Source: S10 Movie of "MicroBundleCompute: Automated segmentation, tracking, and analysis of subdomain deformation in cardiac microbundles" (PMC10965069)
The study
The authors present open-source software that tracks natural image texture in label-free movies of beating engineered heart tissue, and test it on synthetic movies and three kinds of culture device.

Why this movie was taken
It is Example 1 of the "Type 3" device, a soft PDMS seeding well with cage-like microstructures printed on its sides for cell attachment. The tissue is human iPSC-derived cardiomyocytes with human mesenchymal stem cells in collagen, filmed 4–9 days after seeding. It is actuated from the right side at 0.5 Hz by sawtooth pressure waves (about -6 kPa peak, equivalent to about 2.5% strain). Grey is the transmitted-light image (probably brightfield; not stated for this example). Dots are software-tracked points, coloured by absolute displacement in pixels (purple low, yellow high), measured from the first frame of each beat. Single panel; frame and beat numbers are printed (frames 46–342, beats 0–4). Type 3 movies were acquired at 30 Hz, so about 10 s. Pixel size not given here.

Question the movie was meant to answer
How does displacement vary across the tissue and over time within each beat?

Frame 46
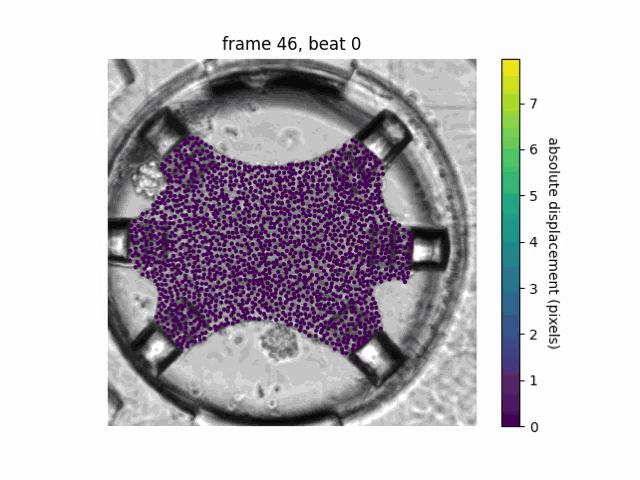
The system is a small sheet of engineered heart muscle held between six cages in a soft well. Cardiomyocytes supply the beat: in such cells, an action potential spreads through gap junctions, calcium rises, and myosin pulls on actin until calcium is pumped away. Mesenchymal stem cells and collagen form the supporting matrix, and stromal cells typically compact it. The tissue's free edges curve inward between the cages, as expected of a sheet that has pulled itself tight against fixed anchors, so it probably carries resting tension even between beats. Two rounded clumps, probably cells that never joined the sheet, lie outside its margin.

The experiment pulls on the well from one side with a sawtooth pressure wave every 2 s, about 60 frames. It asks how far each region moves, and when. Both passive stretch and active contraction can move tissue, and displacement alone does not separate them. The roughly 60-frame spacing implied by five beats matches the actuator's period.

Every tracked point now reads near zero, from cage arms to centre, because this frame is the reference for beat 0. That sets a baseline but does not identify rest: it says nothing about where the actuator stands in its cycle or whether the muscle is slack.

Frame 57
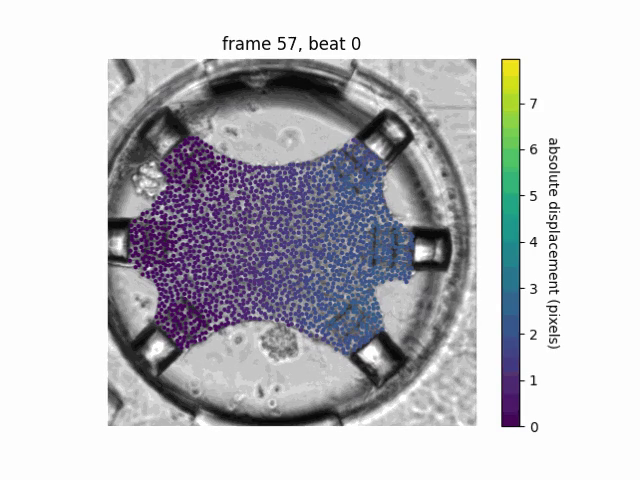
The tissue is being stretched from the actuated side, and nothing here requires its own contraction. Over about 0.37 s, displacement climbs steadily to roughly 2–2.5 pixels beside the three actuated-side cages, passes through about 1–1.5 in mid-sheet and stays below about 0.5 at the opposite cages. The cages and wall on the actuated side shift slightly outward, carrying the attached cells with them. A beat shortening the sheet would instead tend to draw both ends inward.

The smooth fall-off matters more than the peak: neighbouring regions move by slightly different amounts, so the stretch is shared across the sheet rather than concentrated at a tear or slipping attachment. Collagen and cell junctions probably pass the load along, while titin in the cardiomyocytes resists lengthening. The steady rise fits a pressure ramp better than a brisk twitch, though a weak contraction could be hidden beneath it. "Beat 0" is therefore so far mainly an actuation cycle.

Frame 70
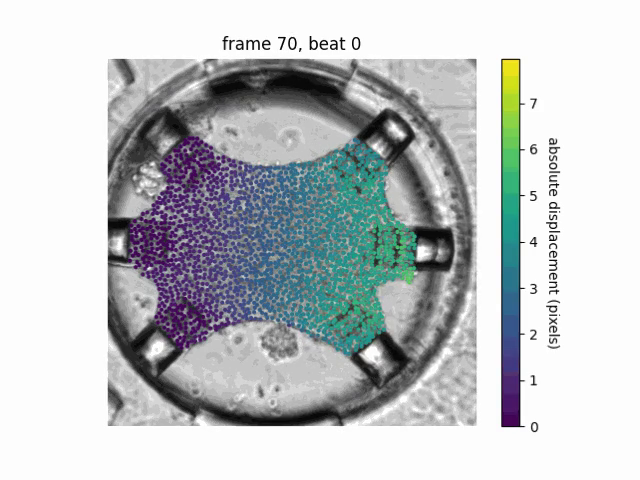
The tissue is still being lengthened, with no sign yet of recoil. Over another 0.43 s, displacement beside the actuated-side cages climbs to about 5 pixels in the middle lobe and 3.5–4.5 in its diagonal neighbours, and mid-sheet reaches about 2.5, while the opposite lobes stay below about 0.5. The middle lobe's rate, about 0.2 pixels per frame, is close to that before, as expected if the sheet follows the pressure ramp.

The gradient steepens but keeps its smooth shape, so the cells and collagen are probably sharing more strain across the same load path, with no obvious slip at the cages. The middle lobe leads, and its small free corner reaches about 5.5–6, perhaps because it sits farthest out or swings slightly.

No brief inward jerk interrupts the climb, and the opposite cages stay still, which weakens the case for a strong twitch in this window; a weak or isometric one could still be masked. In heart muscle generally, lengthening loads titin and makes myofilaments more calcium-sensitive, but this movie cannot show that response.

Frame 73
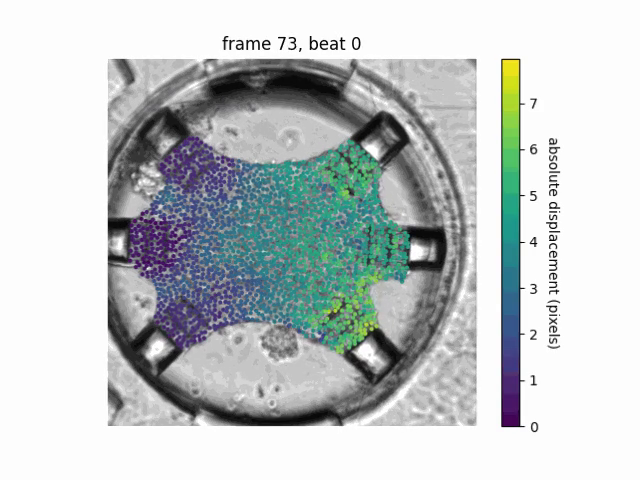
The tissue recoils as the actuated wall lets go, the fast return of the sawtooth, and a muscle twitch begins at almost the same moment. In 0.1 s, the actuated-side lobes move about 10 pixels inward. Stored tension in titin, collagen and the soft PDMS probably helps drive this, at well over ten times the ramp's speed.

Displacement there first falls to about 2 pixels, then rises to about 4–5 in the middle lobe and 5–7 in its neighbours. That is a change of direction through the reference position, not renewed stretch, so frame 46 was already partly stretched.

Recoil cannot account for the far side. From the first frame of release, the opposite lobes rise from about 0.3 pixels to about 1, and they and their cages shift toward the sheet's centre, the middle one against the direction of the recoil. A sheet merely losing tension would let those cages spring outward. Cardiomyocytes shortening and pulling on every anchor fit better. The free edges bulge outward meanwhile, perhaps because the curved margins straighten as the cages are drawn together.

Because twitch and release coincide here, unloading could have triggered it. Scattered odd values probably reflect tracking slips during the jump.

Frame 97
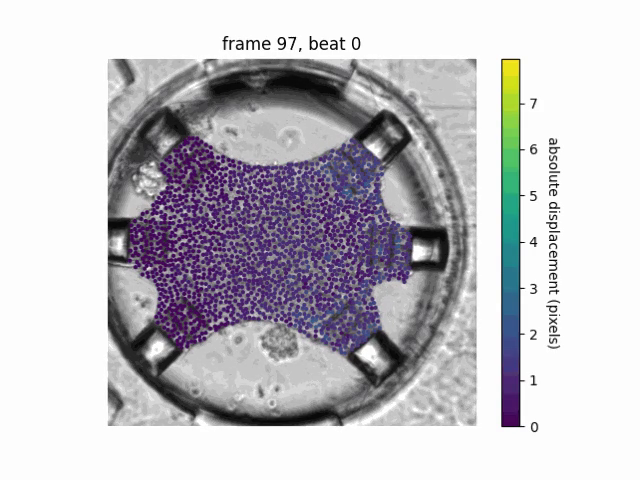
The muscle holds its twitch, relaxes, and the next pressure ramp then carries the actuated-side cages outward. For about 0.3 s the opposite cages and lobes stay drawn toward the centre and both free edges stay bulged. Then, over about 0.15 s, the opposite lobes fall from about 1.2–1.5 pixels to about 0.3, their cages spring back outward and the edges return to their curve. The ramp barely moves that side, so cardiomyocytes letting go, as calcium is pumped away and cross-bridges detach, explains it best. The twitch lasts about 0.5 s in all.

Mid-sheet gives back its extra shift in step, dropping from about 3.5 to 2 pixels within 0.2 s and then slowing. On the actuated side, displacement falls from about 4–6 to 1–1.5 by now. Here, falling displacement means return toward a partly stretched reference, not relaxation to rest. The middle lobe's steady return, near 0.15–0.2 pixels per frame, matches the earlier ramp.

Two processes therefore share this interval: a quick release of active pull, strongest away from the actuator, and slow passive re-stretch from the actuated side. The even return with no visible residual slip points to largely elastic coupling.

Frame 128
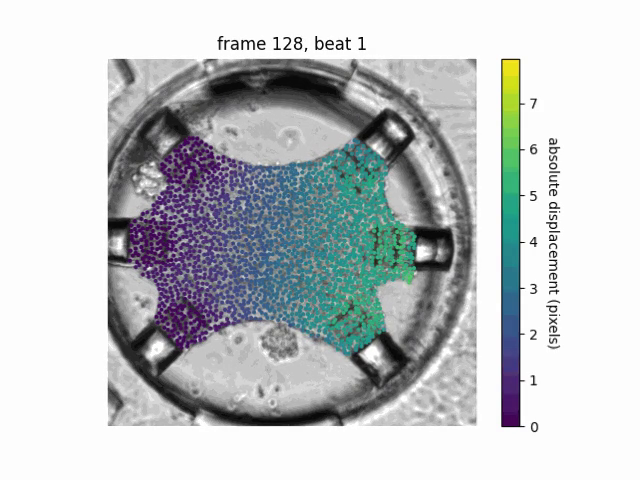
The tissue completes one loading cycle and is well into the next, still being lengthened by the ramp. Before the reference resets, almost every region has come back to within about 0.5 pixels of its beat 0 start, so cells and collagen regained their positions with little creep or slip at the cages. The few odd values left from the recoil vanish at the reset, supporting tracking slips over local tissue motion.

Displacement falls to zero and rises again without the tissue reversing: the actuated-side cages keep moving outward throughout. Each "beat" therefore starts partway up the ramp, not at rest or contraction onset.

By now the middle lobe reads about 5–5.5, mid-sheet about 2.5 and the opposite lobes below 0.5, nearly matching frame 70. Mid-sheet again moves about half as far as the actuated side, the proportion expected of a quiet sheet shared along one load path. The opposite cages stay still and the free edges keep their curve, so no twitch interrupts this climb; the muscle is between beats and behaves as a passive elastic sheet.

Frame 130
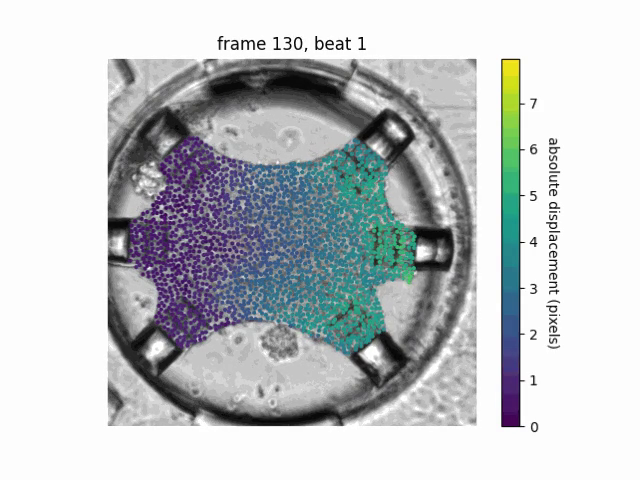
The muscle begins to contract while the actuator still holds it stretched. From frame 129, before any release, all three opposite lobes rise from about 0.3 pixels to about 0.7–1, moving toward the sheet's centre: the two diagonal ones converge on each other and the middle one moves toward the actuator, their cages bending with them. The surroundings of the well stay still, and the lobes move in different directions, so this is not the whole device being nudged.

The actuated side yields too. One diagonal lobe slips back by nearly 1 pixel, tissue just inward of the middle lobe drops from about 3.5 to 3, and mid-sheet from about 2.4 to 2, while the middle lobe holds near 5. Tissue that the ramp had been carrying outward is now being pulled back. Both free edges start to bulge outward.

Cardiomyocytes shortening between all six anchors explain these changes together. They began with the wall still held out, so unloading did not start this twitch; stretch itself, or a spontaneous rhythm, could have. It starts about 58 frames after the last, which coincided with release, so it falls slightly earlier in the pressure cycle.

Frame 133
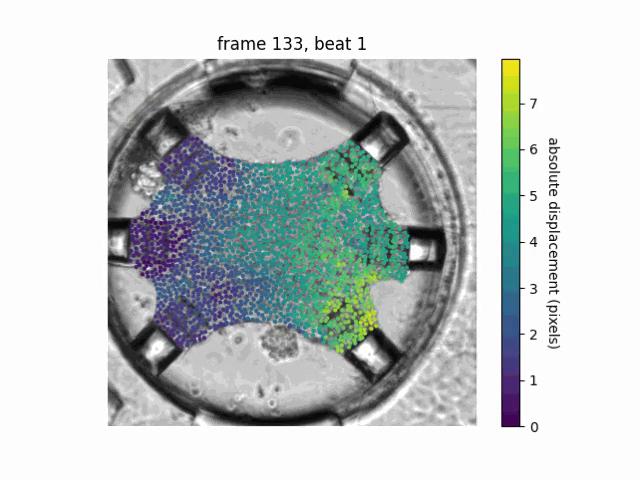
The tissue recoils as the sawtooth releases, 60 frames after the last release, onto muscle that has already begun to shorten. Actuated-side displacement drops from about 5 pixels to 1 within one frame as the cages pass back through the reference position, then grows inward to about 4.5–5 in the middle lobe, 5–6 in one neighbour and 6–7 in the other.

Mid-sheet moves about 4 pixels away from the actuator, nearly as far as the middle lobe, while the opposite middle lobe stays displaced about 0.7–1 the other way. The two regions converge, with low displacement where the motions meet, so much of the shortening lies in the half away from the actuator. A passive sheet giving back its stretch would not draw that anchor toward the centre; cardiomyocytes pulling would.

The opposite diagonal lobes rise to about 1.5, more than their middle neighbour. They are pulled mainly across the line of actuation, toward each other, so the recoil does not oppose it. On the middle lobe recoil and active pull act in opposite directions and partly cancel.

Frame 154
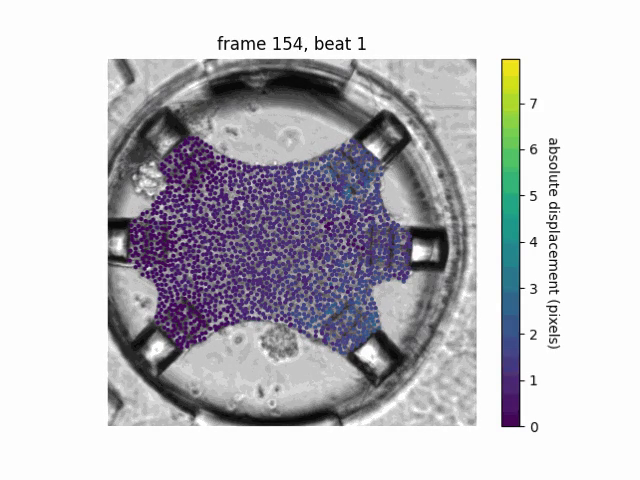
The muscle relaxes while the next pressure ramp lengthens the sheet again, and the two processes separate in time. Displacement eases only slightly for about 0.2 s. Over the next 0.2 s, mid-sheet falls from about 3.5 pixels to below 2 and the opposite diagonal lobes from about 1.5 to below 0.5, as their cages spring outward and the bulged free edges return to their curve. After that, mid-sheet slows to roughly 0.1 pixels per frame, about the pace seen during plain stretch.

The early, faster return includes tissue the ramp barely moves, so it marks cardiomyocytes letting go as calcium is probably pumped away and cross-bridges detach. From onset to relaxation takes about 0.5 s, plausible for a twitch in such cells and the same as in beat 0.

Timing separates muscle from actuator. Relaxation comes about two frames sooner after release than in beat 0, just as onset did; both events are 58 frames after their predecessors, against 60 for the wall. An intrinsic rhythm near 1.9 s would do this, though two cycles are too few to exclude a variable response to stretch.

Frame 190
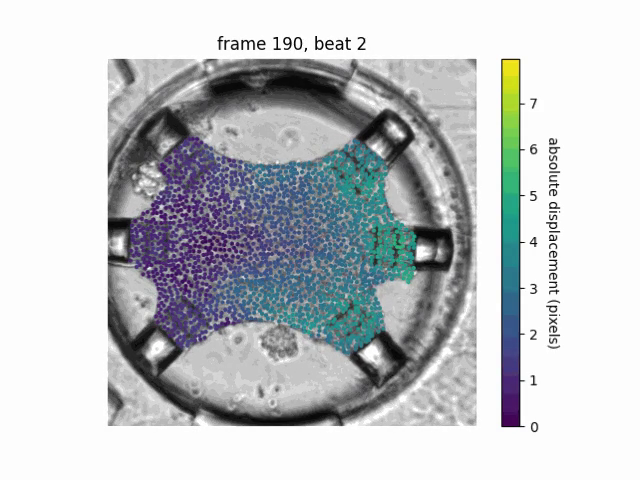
The muscle is contracting while the ramp still holds it stretched, the clearest sign yet of active shortening. The sheet first finishes its return, then lengthens from the new reference in the familiar smooth gradient: by frame 184 the actuated lobes reach about 3.5–4 pixels, mid-sheet about 2–2.5, and the opposite lobes stay below about 0.5.

From about frame 187 the pattern breaks. The opposite lobes rise to about 1–1.2 as they and their cages are drawn toward the centre, with a quieter zone just inside them. Tissue inward of the middle actuated lobe drops from about 3.5 to 2.5 and mid-sheet from 2.4 to 1.6, reversing the direction the ramp gave them. The middle actuated lobe stalls near 4–5, and the diagonal ones are drawn toward each other. Both free edges bulge outward, reaching about 2.5–3, perhaps as their curved margins straighten between converging cages. Cardiomyocytes pulling the sheet in on itself against cages still held outward would explain this; slack cannot, because the sheet is taut.

Release therefore did not trigger this twitch. Successive twitches began with release, two frames before it and now about four before it, a drift expected of a spontaneous rhythm slightly faster than the actuator.

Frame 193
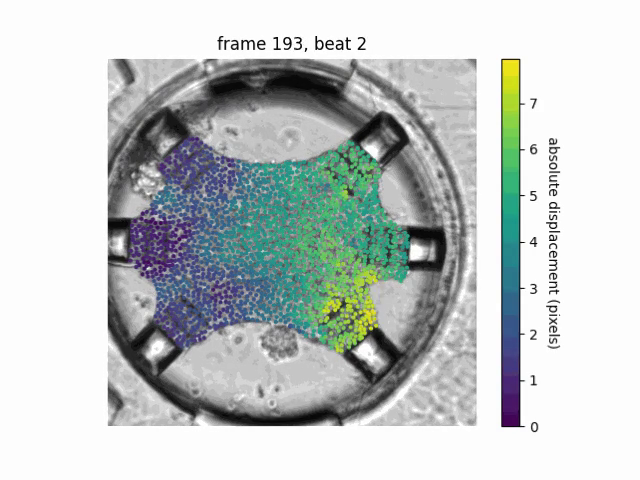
The sheet recoils onto muscle that is already contracting, so released stretch and active shortening now add together. The wall lets go 60 frames after the previous release, and within one frame the actuated-side lobes fall from about 3.5–4.5 pixels to 0.5–1.5 as they pass their reference. They then move inward to about 5 in the middle lobe, 5.5 in one neighbour and about 7 in the other.

Tissue just inward of the middle lobe reaches about 5.5–6, more than the lobe itself. Cardiomyocytes pulling from within the sheet would do this, although the diagonal lobes could also drag it along. Measured from one fixed position, the lobes stop at almost the same place after all three releases, although the twitch is further developed each time. The wall and the fully shortened sheet probably set that end point together.

The opposite diagonal lobes hold about 1.5 through release, while their middle neighbour stays lower, near 0.7–1. The diagonal lobes are pulled mainly across the line of actuation, so the contraction persists there unopposed; on the middle lobe the recoil pulls against it.

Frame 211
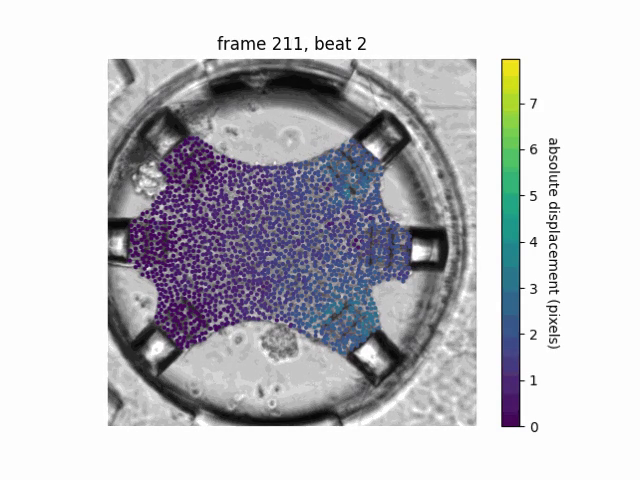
The muscle lets go while the new ramp re-stretches the sheet, completing the twitch that began before release. For the first 0.2 s displacement only eases. Over the next 0.2 s, mid-sheet falls from nearly 4 pixels to about 2 and the opposite diagonal lobes from about 1.4 to 0.5. Mid-sheet then slows to about 0.1 pixels per frame, while the middle actuated lobe returns near 0.2 throughout, so the fast phase belongs to the tissue rather than the actuator.

The pattern of active pull dissolves at the same time: tissue inward of the middle lobe no longer exceeds it, and the quiet zone beside an opposite lobe merges into a smooth gradient. Cardiomyocytes probably release together as calcium is cleared and cross-bridges detach. Slack being taken up may contribute.

Contraction thus lasts roughly 0.5–0.7 s. Relaxation may come slightly sooner after release than last time, as an earlier-drifting twitch predicts, but the difference is only a frame or two.

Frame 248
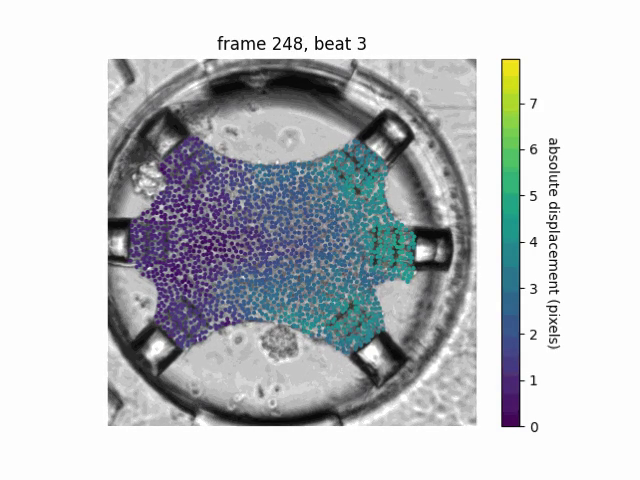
The muscle starts a new twitch while the ramp is still stretching it, and it does so earlier in the pressure cycle than last time. The sheet first finishes recovering, then lengthens from its new reference in an orderly gradient. By frame 244 the actuated lobes reach about 3.5–4 pixels and mid-sheet about 2.4, while the opposite lobes stay near their reference.

From frame 245, the opposite lobes rise to about 1.2 as they and their cages are drawn toward the centre, and a quieter zone appears just inside them. Tissue inward of the middle actuated lobe drops from about 3.5 to 2.4 and mid-sheet to 1.6, though the lobe itself stays near 4, its climb halted. The free edges bulge outward and reach about 2.5–3. Cardiomyocytes pulling the taut sheet inward from its anchors would do all of this, the edges probably straightening as the cages they span are pulled together.

Onset comes 58 frames after the last, about six frames before the expected release, where it was four. That fits a spontaneous rhythm near 1.9 s, slightly faster than the actuator, with stretch not strictly pacing it.

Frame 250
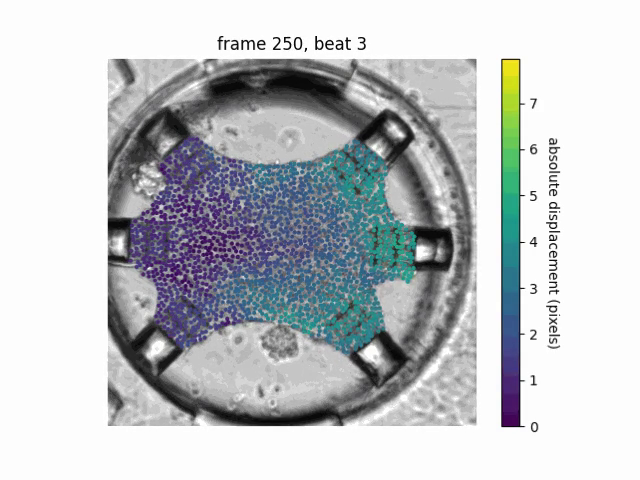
The twitch nears its full strength while the actuated-side cages still hold the sheet stretched, so the cardiomyocytes are shortening against nearly fixed ends. Over 0.07 s, the opposite lobes rise slightly, from about 1–1.2 pixels to 1.2–1.5, while a zone just inside them stays near 0.7. Those lobes are being drawn toward the centre and mid-sheet has been pulled the other way, so the tissue between them is shortening, and the quiet zone is where the two motions meet.

The middle actuated lobe barely changes, near 4, because the active pull is holding it back against the ramp. Both free edges near mid-sheet gain slightly, one more than the other. They are moving outward, away from the sheet's midline, so this is the sheet widening or its curved margin straightening as it shortens, not an inward pull at an uncaged border. Their unevenness could reflect differences in cell alignment or sheet thickness, neither of which is measured here.

No release has occurred yet, 57 frames after the last completed recoil, which strengthens the case that contraction starts before unloading.

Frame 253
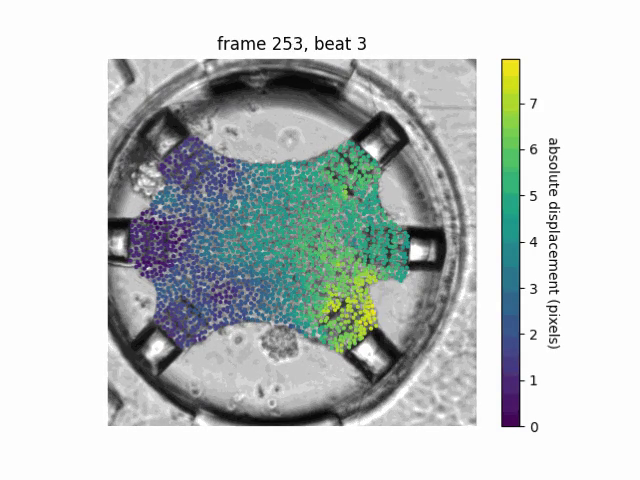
The sheet recoils onto muscle that is already shortening, so the actuator's release and the twitch coincide again. Release comes 60 frames after the last, about six frames after the twitch began, so unloading did not start it. In one frame the middle actuated lobe drops from about 4 pixels to about 1; it then moves inward past its reference to about 3.5 and then 4.5–5. This slowing return fits stored elastic tension running down in tissue and PDMS.

Tissue just inward of that lobe again reaches about 5.5–6, exceeding the lobe itself, while the most mobile diagonal lobe reaches about 7. Cardiomyocytes pulling from within probably add to the recoil, though the diagonal lobes could drag this tissue along. The opposite diagonal lobes hold about 1.5 as their middle neighbour stays near 0.7–1, so the difference between anchors repeats too.

The lobes stop where they did after frame 193, although the twitch is further advanced. Part of the sheet's shortening was already done before the wall let go: the actuated lobes started this recoil less far out, so they travelled a shorter distance to the same end point.

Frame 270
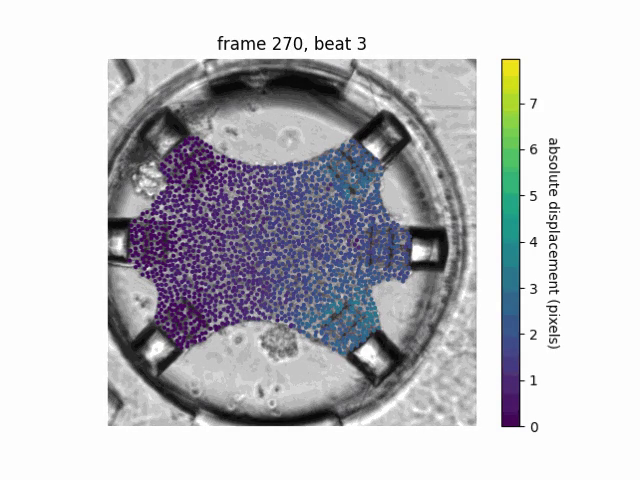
The muscle relaxes sooner after release than in earlier cycles, then is passively re-stretched by the new ramp. Displacement eases only for about 0.1 s. Over the next 0.2–0.3 s, mid-sheet falls from nearly 4 pixels to about 2 and the opposite diagonal lobes from about 1.5 to below 0.5, as expected if cardiomyocytes clear calcium and detach cross-bridges. The opposite cages spring outward and the bulged free edges sink back together. The excess movement inward of the middle actuated lobe fades. Mid-sheet then slows to little more than 0.1 pixels per frame, while that lobe keeps returning steadily at about 0.15.

The opposite lobes have given back half their shift about 7 frames after release, against about 9 last cycle and 11 before that. Slack taken up by an unchanged actuator should keep a fixed delay, so this shift favours active relaxation. Twitch onset and relaxation have moved earlier by the same two frames, and the twitch keeps its length of about 0.5 s, supporting a spontaneous rhythm slightly faster than the actuator. Mid-sheet is a poorer clock, because the ramp also moves it.

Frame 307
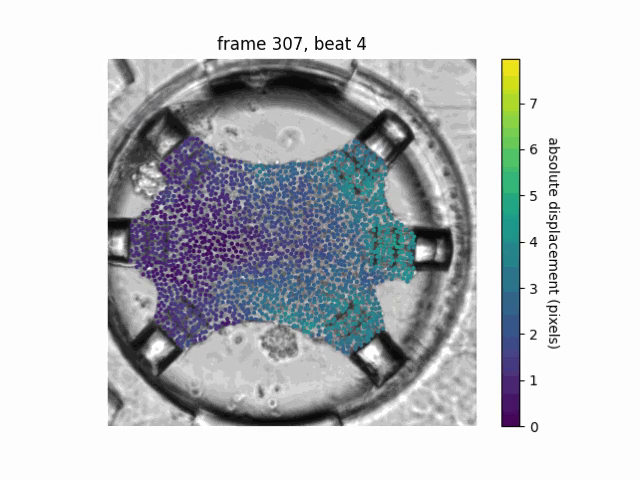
The muscle starts another twitch on the rising ramp, earlier in the pressure cycle again. The sheet first returns almost everywhere to within about 0.5 pixels of its beat 3 start, so repeated loading leaves little residual slip. It then lengthens passively: by frame 301 the actuated lobes reach about 3–3.5, mid-sheet nearly 2 and the opposite lobes stay below about 0.5.

From frame 303, tissue inward of the middle actuated lobe falls from about 2.9 to 2.4 while that lobe stays near 3.5–4, its advance almost halted. Because this tissue had been moving outward, the drop implies an inward pull, as cardiomyocytes shortening between held cages would produce. The opposite lobes rise to about 1.2 toward the centre around a quiet zone, their cages bending with them. Both free edges bulge outward, one reaching 3 or more and the other less, so the deformation is uneven.

Onset comes 58 frames after the last, about eight frames before the release expected at 311; now about four frames remain. Each twitch has gained two frames on the actuator. A spontaneous period near 1.9 s fits best.

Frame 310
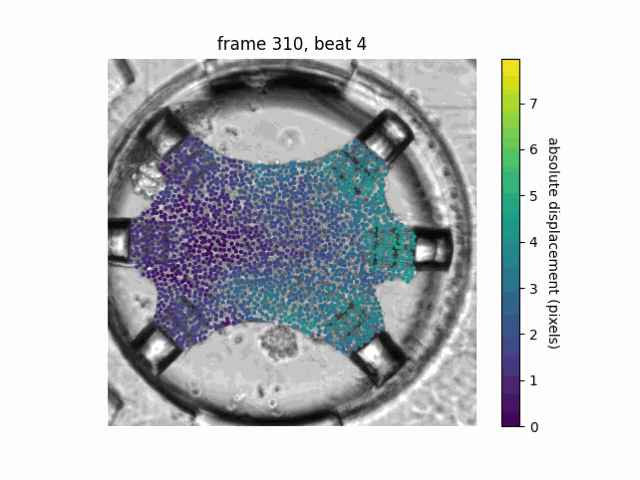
The muscle holds its twitch while the ramp keeps pulling, so the cardiomyocytes are probably near peak shortening against cages still held outward. Over 0.1 s the pattern scarcely changes. The tip of the middle actuated lobe creeps outward by about 0.2 pixels, to nearly 4, its diagonal neighbours stay near 3.5, and tissue just inward stays near 2.4. Before the twitch the ramp carried these lobes outward at well over 0.1 pixels per frame, so their near standstill shows active pull offsetting the stretch.

The opposite lobes stay near 1.2–1.5 around the same quiet zone, their cages still drawn toward the centre, and both free edges remain bulged. At frame 250 those lobes were still climbing slightly; now they have levelled off before release. That fits a twitch further advanced at this point in the pressure cycle, as the slightly faster spontaneous rhythm predicts, although the differences are only a few tenths of a pixel.

